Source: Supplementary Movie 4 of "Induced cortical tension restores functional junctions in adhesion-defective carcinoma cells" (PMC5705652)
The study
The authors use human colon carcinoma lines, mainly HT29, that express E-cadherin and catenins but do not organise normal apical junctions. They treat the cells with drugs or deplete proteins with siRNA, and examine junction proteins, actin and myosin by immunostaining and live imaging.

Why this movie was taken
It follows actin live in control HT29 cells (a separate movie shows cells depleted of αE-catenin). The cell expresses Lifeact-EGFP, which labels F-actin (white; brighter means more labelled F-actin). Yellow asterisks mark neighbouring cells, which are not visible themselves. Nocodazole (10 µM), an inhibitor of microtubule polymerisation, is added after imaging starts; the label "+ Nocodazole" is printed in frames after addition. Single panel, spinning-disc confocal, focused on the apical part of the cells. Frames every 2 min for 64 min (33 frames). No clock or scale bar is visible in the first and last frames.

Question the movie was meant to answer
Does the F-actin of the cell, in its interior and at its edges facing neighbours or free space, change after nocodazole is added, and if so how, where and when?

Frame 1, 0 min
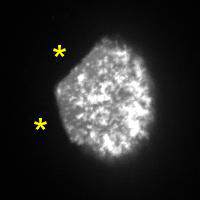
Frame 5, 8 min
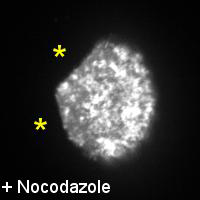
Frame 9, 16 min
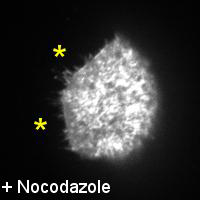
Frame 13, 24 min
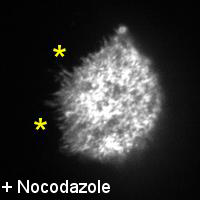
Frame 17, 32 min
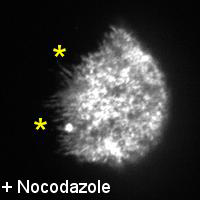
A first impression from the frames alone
Edge remodelling starts at the corner between the two neighbours and then spreads along both borders. Seen: F-actin brightens at the corner at 6-8 min. At 10 min the sharp corner has rounded off, with the borders still smooth. The first short spikes stand near the corner at 12 min, and by 16-18 min they line most of both borders, while part of the upper border and a thin line on the lower one stay smooth longest. Established: in other epithelia, multicellular corners concentrate tension. Inference: the corner may be the weakest or most loaded contact, so it gives way first and the fringe propagates from it, rather than the whole border responding at once. The notes treated the 8 min corner patch as ordinary turnover; its place just before the rounding makes it a candidate precursor.

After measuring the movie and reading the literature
Cell corner blunts just before actin spikes spread
In the one colon cancer cell filmed, the corner wedged between two neighbours blunted within minutes of adding a microtubule-blocking drug and actin spikes first appeared on one side of it, but the spikes did not then spread outward along both borders.

No vehicle-treated or second control cell was available, so what follows describes one cell and its cause is untested.

HT29 cells hold E-cadherin and catenins but adhere loosely. Nocodazole activates RhoA and contracts the apical cortex; the paper reports that smooth borders become a fringe of actin protrusions while the periphery retracts, and that this needs aE-catenin. The claim here is that the change starts at the corner between two neighbours and spreads along both borders.

The corner does blunt early. Its angle was 118-129 degrees in frames 1-5, 140 at 10 min and 159 at 12 min, returning to 127 by 16 min as the fringe grew. The edge moved in by 3.4 then 5.6 px; 2.1 then 3.5 px remain after subtracting whole-cell shift and scaling, against at most 0.7 px before. A focal shift may contribute at 10 min, since interior correlation drops, though border sharpness holds.

The bright corner patch is not a convincing precursor: at 8 min seven of 34 border positions were brighter, and the corner was no brighter than before drug.

The spread holds on one of two borders. The first faint spike stands at 10 min on the upper flank, 3-4 um from the vertex. Along the upper border half-rise runs from 11 min beside the corner to 15 min in the middle, in 6 of 9 settings. Along the lower border it is flat or reversed, about 13 min at the far bend and 14-15 nearer the corner; the vertex is late, 15.5 min. The far end of the upper border receded together with the corner. No single origin survived changes of setting. The free edge gained no clear fringe.

Recession at 10 min follows initial curvature (rho about -0.58), as rounding would give, yet the sharp lower bend moved outward. The simplest account is a contracting cell that rounds, with tethers appearing patchily where anchored actin is stretched. Contraction, anchoring and tension are inferred; neighbours, cadherin and myosin are unseen here. A weak corner launching a front is contradicted by the lower border.

Five other movies offer no comparable cell. Figure 6a prints this cell with the blunt corner and flank spikes visible but undescribed. The authors report breaks at multicellular junctions in fixed cells, and gaps at loaded vertices are known in fly embryos. What remains new is a small timing detail. Seconds-scale imaging of many cells with both membranes labelled and a vehicle control would settle it.

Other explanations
1. Corner as weakest or most loaded contact launching a propagating front (first reader), about 12%. For: recession precedes most spikes; upper-border order. Against: simultaneous recession at the far upper end, reversed or flat order on the lower border, late vertex bin, no robust single origin.
2. Focal-plane change or disturbance at frame 6, about 20% as a main contributor to the rounding. For: interior correlation between frames 5 and 6 falls to 0.55 from 0.66-0.76; another optical section could look rounder; the angle later recovers. Against: border sharpness scarcely changes (upper 38.0 to 36.7, lower 30.6 to 29.2), and recession deepens over frames 7-8.
3. Spontaneous edge remodelling unrelated to drug, about 10%. Only three unlabelled pre-drug frames and no vehicle movie. The aE-catenin result argues for specificity of the fringe, not of the rounding.
4. Bright corner patch as precursor: rejected by brightness ranks, about 3%.

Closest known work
Nearest: PMC5705652 (source, opened): same cell, same recession and protrusions, and incomplete multicellular junctions in fixed cells. Left as new: only the timing, corner blunting at 10-12 min and first spikes on its upper flank, in 1 cell.
PMC11888364 (opened): fly embryo tricellular junctions under tension; Fimbrin loss raises E-cadherin gaps to 21% of 3-cell and 35% of 4-cell junctions. Same idea of vulnerable vertices; differs in organism, perturbation and absence of a spike fringe.
PMC5241865 (opened): EpCAM loss in Caco2 clusters contractile activity at tricellular contacts. Same vertex mechanics in intestinal cells; differs in cause and timescale.
No retrieved title or opening described fringe onset ordered from a corner; the search matches titles and abstracts only.

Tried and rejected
Corner brightening as precursor: rejected. Whole-cell shift or uniform shrinkage as cause of the corner recession: rejected by residuals. Defocus as sole cause: disfavoured, not excluded. Single symmetric origin of spread: scattered centres in 36 settings, not accepted; strict thresholds left positions with no onset, so half-rise times were used. 'Every sharp vertex recedes': failed at the lower bend. Per-pixel p values from a check ignored because neighbouring positions are not independent. Fixed debris as drift marker: no usable spot.

